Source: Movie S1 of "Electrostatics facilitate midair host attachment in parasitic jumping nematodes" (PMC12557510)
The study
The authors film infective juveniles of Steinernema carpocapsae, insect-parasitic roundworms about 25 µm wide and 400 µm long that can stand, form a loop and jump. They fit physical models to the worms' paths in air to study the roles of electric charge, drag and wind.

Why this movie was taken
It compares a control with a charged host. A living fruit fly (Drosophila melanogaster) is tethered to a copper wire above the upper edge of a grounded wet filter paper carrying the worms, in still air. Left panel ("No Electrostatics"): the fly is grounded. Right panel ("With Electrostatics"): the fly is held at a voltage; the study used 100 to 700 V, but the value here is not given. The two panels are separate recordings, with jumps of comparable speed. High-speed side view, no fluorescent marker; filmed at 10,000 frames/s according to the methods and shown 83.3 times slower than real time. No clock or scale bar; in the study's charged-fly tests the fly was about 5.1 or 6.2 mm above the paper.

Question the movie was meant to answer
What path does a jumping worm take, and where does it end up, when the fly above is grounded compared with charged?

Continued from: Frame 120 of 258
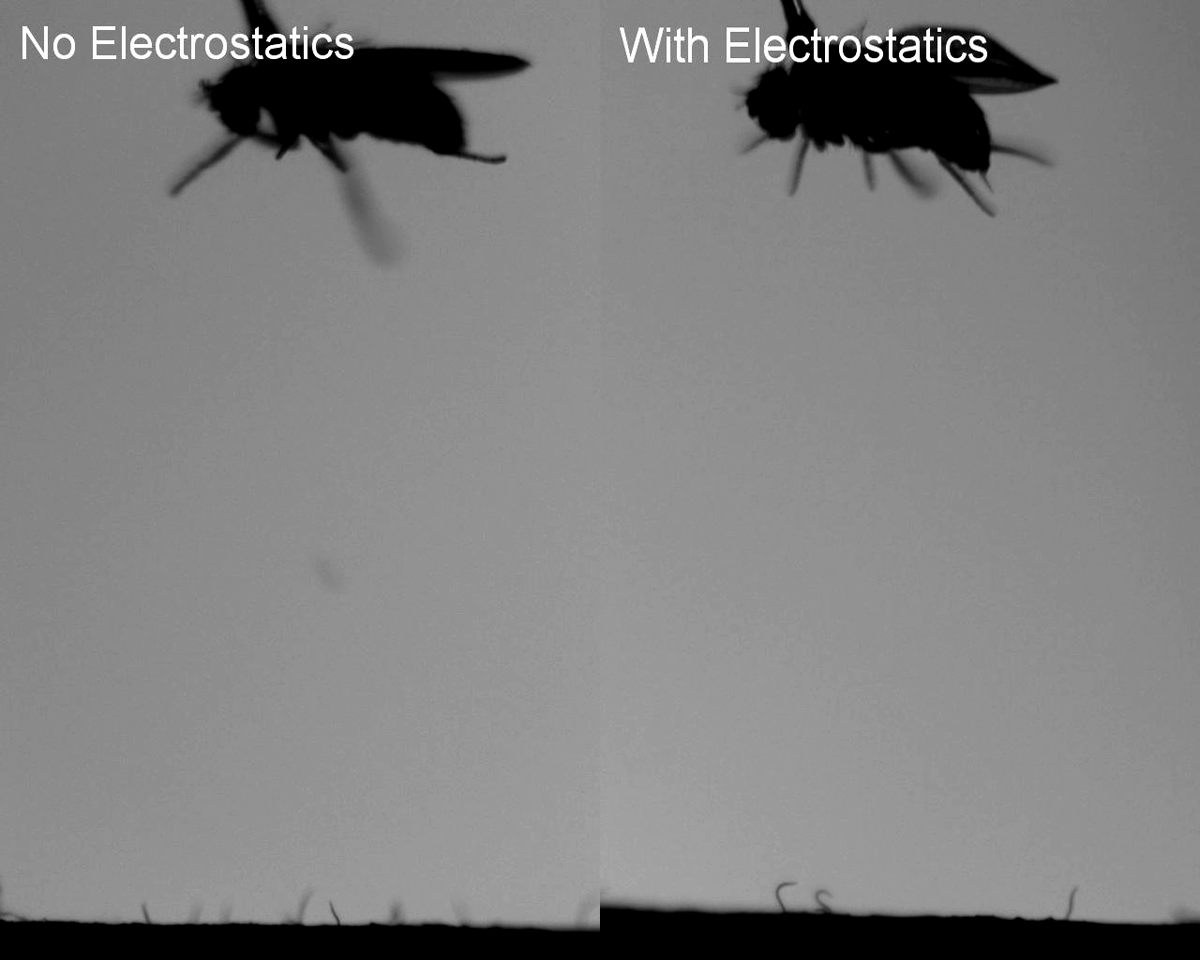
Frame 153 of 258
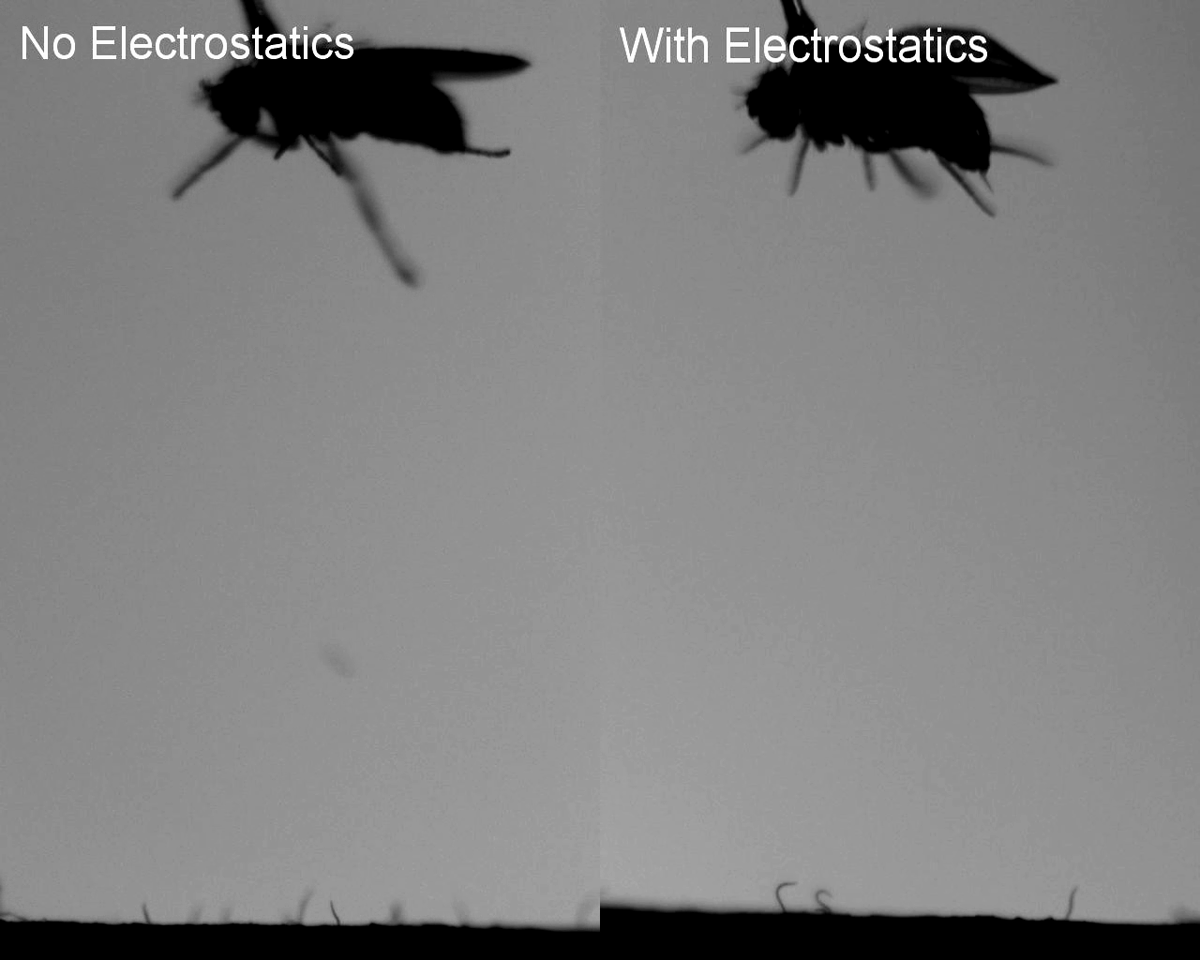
The control juvenile keeps falling at terminal velocity: it loses between one and two body lengths of height in nearly equal steps, confirming the earlier reading. Steady descent means drag balances weight, with no sign of a growing pull toward the grounded fly or the paper. The body tips further, to roughly halfway between vertical and horizontal, and drifts slightly rearward toward its lower end. That continued drift supports a passive glide along its long axis. The slow tilt probably reflects a weak torque from the airflow on a bent body, since the launch spin had stopped before the peak, though blur makes its exact angle uncertain.

The grounded fly keeps lowering and extending its leg, now slowly, and the leg's sharpening outline suggests that it also moves in depth. The worm is far below, so this remains spontaneous movement.

The charged-fly panel is still a held image, so only the control is informative now: its worm is on the way back to the ground without a host.

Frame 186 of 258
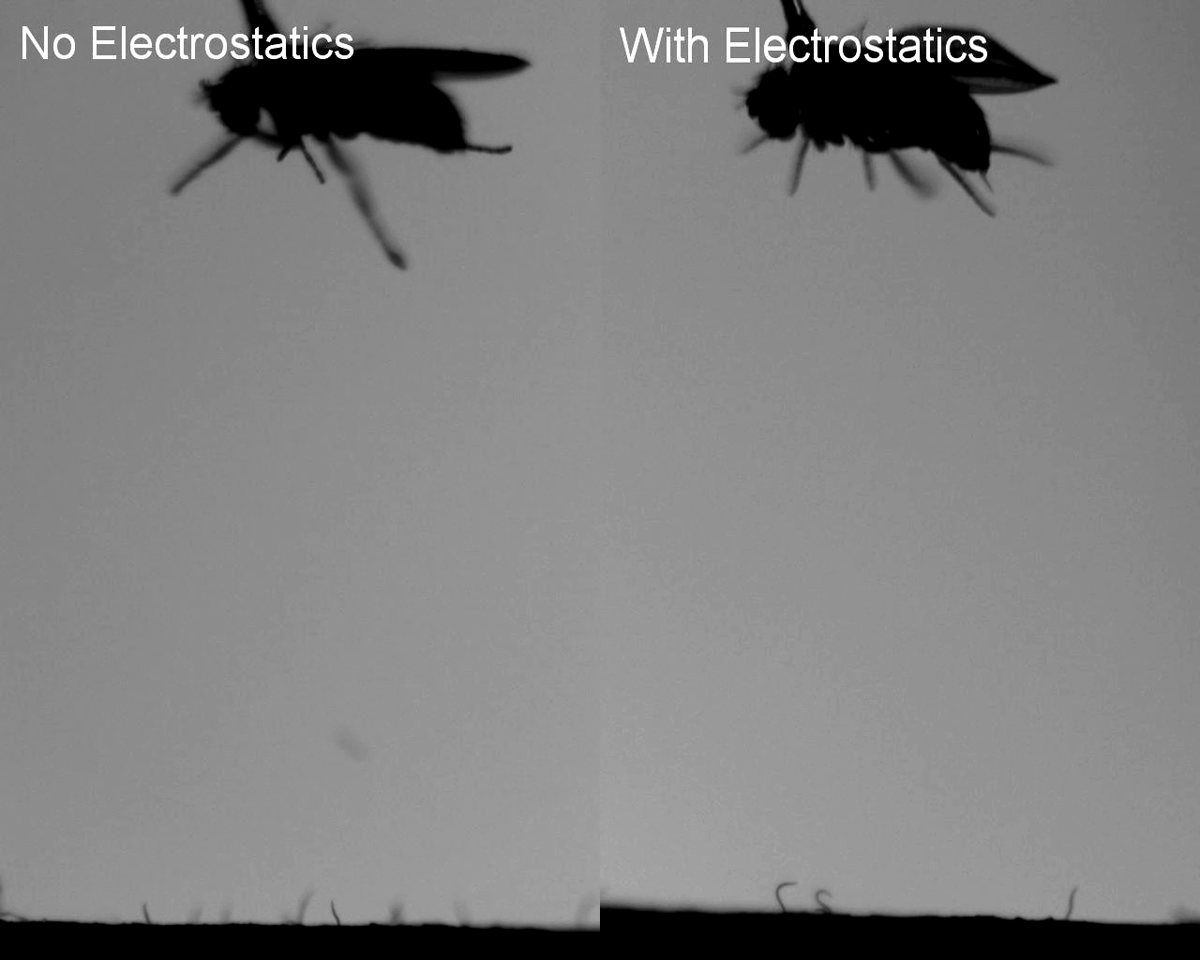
The control juvenile is still sinking at terminal velocity, its drag and weight in balance. It loses another one to two body lengths of height in nearly even steps and is now roughly three body lengths above the standing worms. Its tilt now changes little, staying about halfway between vertical and horizontal, which suggests that it is settling into a stable attitude in the airflow. It slides slightly rearward toward its lower end, as a tilted slender body should, so the passive-glide reading holds without any electric force. Blur still limits how well its angle can be judged.

The grounded fly reverses its leg movement: the long leg stops lowering and draws slowly back up and headward, while a shorter leg beside it also swings headward. These are probably spontaneous searching movements by a tethered fly without footing.

The charged-fly panel remains a held image and adds no evidence about adhesion.

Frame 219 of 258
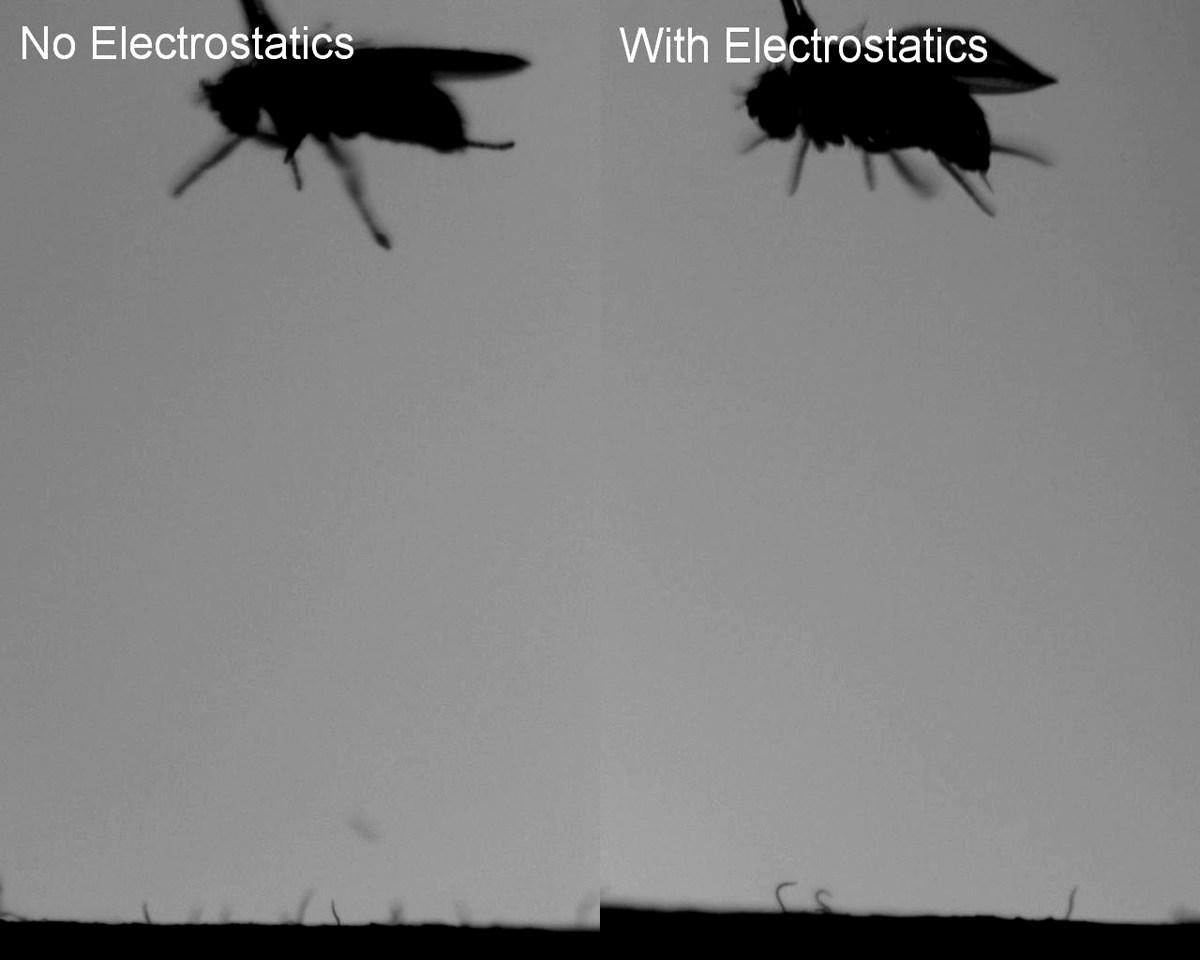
The control juvenile is finishing a missed attack, still falling at terminal velocity. It loses about one and a half body lengths of height in nearly even steps and is now only about one body length above the tips of the standing worms. Its descent neither speeds up nor noticeably slows as it approaches the paper, so neither the grounded surface nor the fly exerts a noticeable pull on it. It still slides slightly rearward toward its lower end, and its tilt holds steady, so it has settled into a stable glide. For a non-feeding juvenile, such a miss probably costs some of its limited reserves without gaining a host.

The grounded fly keeps drawing its long leg up and headward at a slow, steady pace, while the shorter leg swings the same way. This coordinated motion suggests active muscle control, again without a worm touching it.

The control's standing neighbours hold their postures; the charged-fly panel is still a held image.

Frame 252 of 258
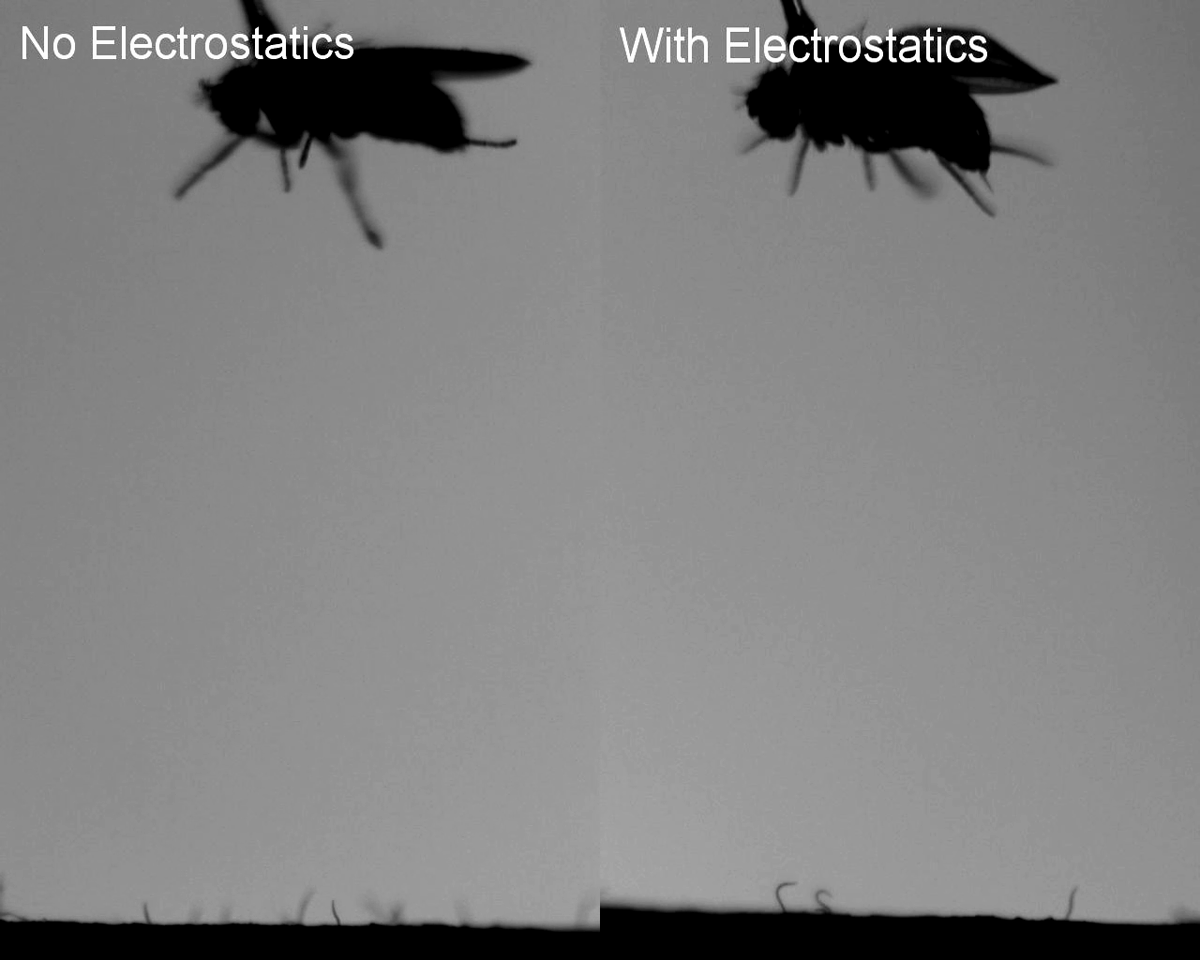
The control juvenile has come back down to the level of its standing neighbours, completing a jump that found no host. It sinks about one and a half body lengths in nearly even steps, so drag still balances its weight, and it keeps sliding slightly rearward. It ends as a faint, oblique blur among the standing worms, just above the paper's edge. Because it lies outside the focal plane, touchdown cannot be confirmed. On landing, the water film would probably recapture it, and it would have to stand and form a loop again before another jump.

The grounded fly continues its slow leg movements: the long leg creeps headward while two shorter legs separate, one swinging headward and the other rearward. These opposed movements look like spontaneous stepping without a foothold.

The charged-fly panel is a held image, so its worm's fate after the first few milliseconds on the abdomen is unrecorded. The two paths still support electrostatic attraction turning a jump into host contact, though one jump per condition cannot show how reliably.

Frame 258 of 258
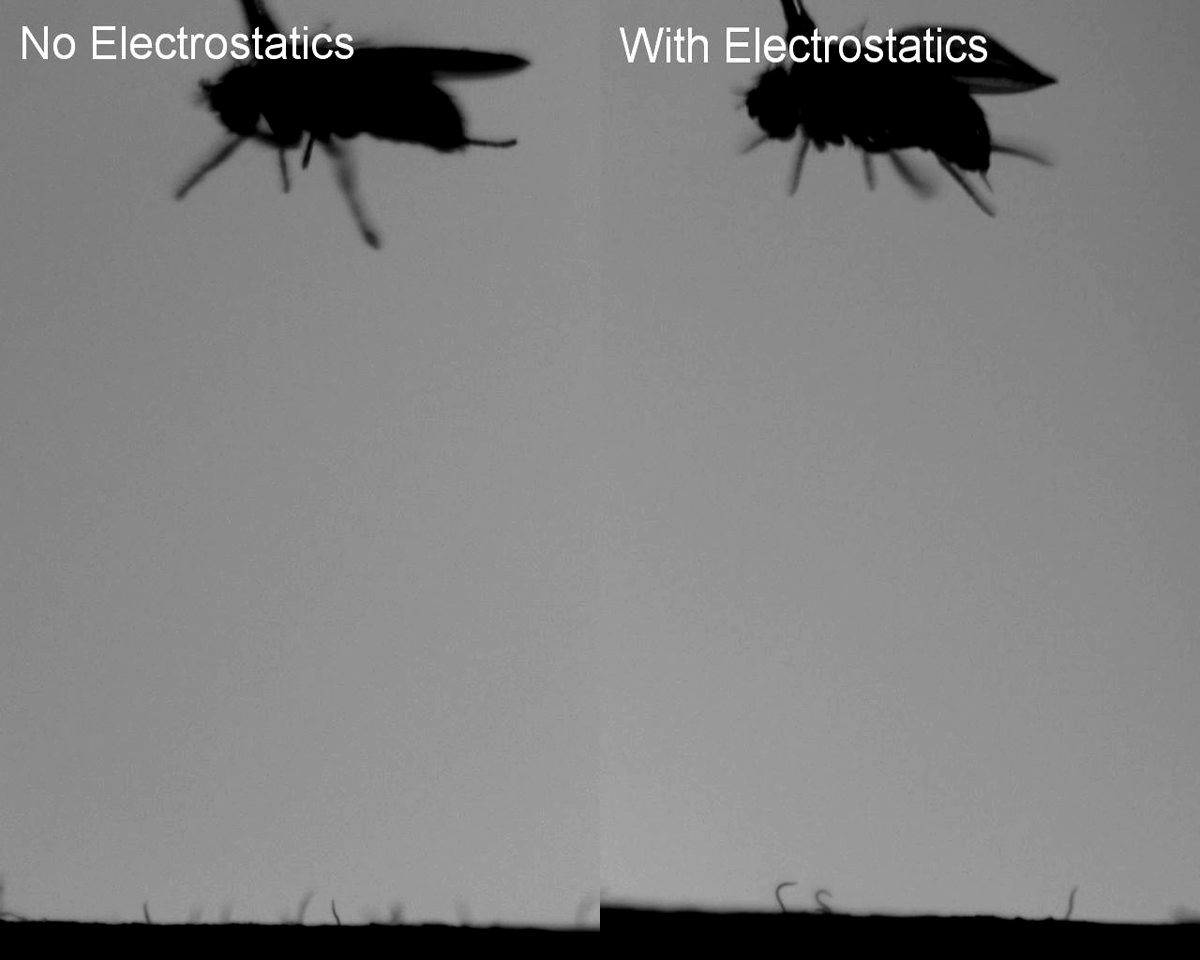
The control juvenile has ended its flight without a host. Over these last frames its faint, oblique blur sinks among the standing neighbours and is lost at the paper's edge, leaving only the upright worms. It shows no bounce and no late change of course. Because it was out of focus, it may have landed on the wet edge or slipped past it, in front or behind, so the water film's recapture of the worm remains a guess.

The charged fly is still shown only as a held image, so the worm at its abdominal tip cannot be said to have outlasted the control's fall. Contact would be only the first step: in other work Steinernema juveniles enter through natural openings such as spiracles before releasing their bacteria [PMC9520725], and no entry is visible here. The grounded fly's long leg creeps only slightly headward.

The two jumps therefore end oppositely: drag and gravity return one worm to paper level, while attraction, most likely electrostatic, carries the other to its host.

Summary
Infective juveniles of *S. carpocapsae* ambush insects by standing clear of the water film, looping and jumping. Stored bending energy launches them; drag soon consumes that momentum. The times below assume 30 frames/s playback, about 0.4 ms per frame; the control's resulting fall speed, roughly 4–7 cm/s given the uncertain scale, suits so small a body.

Both loops release within the first few frames (about 1 ms), and both worms tumble and slow. By frame 31 (12 ms) their paths separate. Below the charged fly, the worm turns back toward its host, speeds up by frame 48 (19 ms) and reaches the rear of the abdomen by about frame 51 (20 ms), where its free end swings twice about a fixed base. The control peaks near frame 48 at about two-thirds of the gap, then sinks, at terminal velocity for most of its fall, to paper level by frame 258 (about 103 ms).

The charged-fly panel is a held image from frame 67 (about 27 ms). It therefore documents only about 6 ms of attachment, and its later stillness says nothing about lasting adhesion.

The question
With the fly grounded, the worm rises, stalls well short of it and falls almost straight back to paper level (frames 48, 120, 186, 258); touchdown itself is out of focus. With the fly charged, the worm curves inward, speeds up late and ends at the abdominal tip (frames 31, 48, 51–59). Speeding up against gravity and drag, with no visible wingbeat, fits electrostatic attraction. The study's Movie S2 shows the same under another charged fly: a worm that has passed its peak and begun to sink turns upward again and accelerates to the fly's abdomen.

The movie clearly answers where these two paths go. It only partly answers why, because there is one jump per condition, launch directions differ, depth is unseen and neither voltage nor worm charge is shown. Contact is inferred from the projecting strand and its swing about a fixed base.

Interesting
1. Standing juveniles beneath the charged fly do not visibly bend toward it or lift off (frames 1–66). Here capillary adhesion and body stiffness probably exceed the electric force. Jumping is not always needed, though: in the study's Movies S7 and S8, standing worms leave the surface for a rubbed syringe and a charged droplet without a visible jumping loop. The jump may matter most when the host is too distant or too weakly charged to break the water film. Confidence is moderate. Test: ramp the voltage at several fly heights while filming living and freshly killed standing worms.

2. The captured worm meets the hind-leg tip in side view but ends at the abdominal tip (frames 49–59), and the worm in Movie S2 also arrives at the underside of the abdomen. Field shape might deliver worms near an entry opening, but launch position, momentum or chance could explain two landings. Confidence is low. Test: map many landings while varying launch position, voltage and fly orientation, then track where worms enter.

3. The incoming worm reverses its swing and approaches with a bent end leading (frames 27–48), whereas the control's tilt settles and holds steady around its peak (frames 25–60). Field torque is a plausible cause, but airflow or active bending could contribute; which end is the head is unknown. Confidence is low. Test: film with two synchronized cameras, marking the head and comparing living and immobilized worms released at matched speeds and charges.

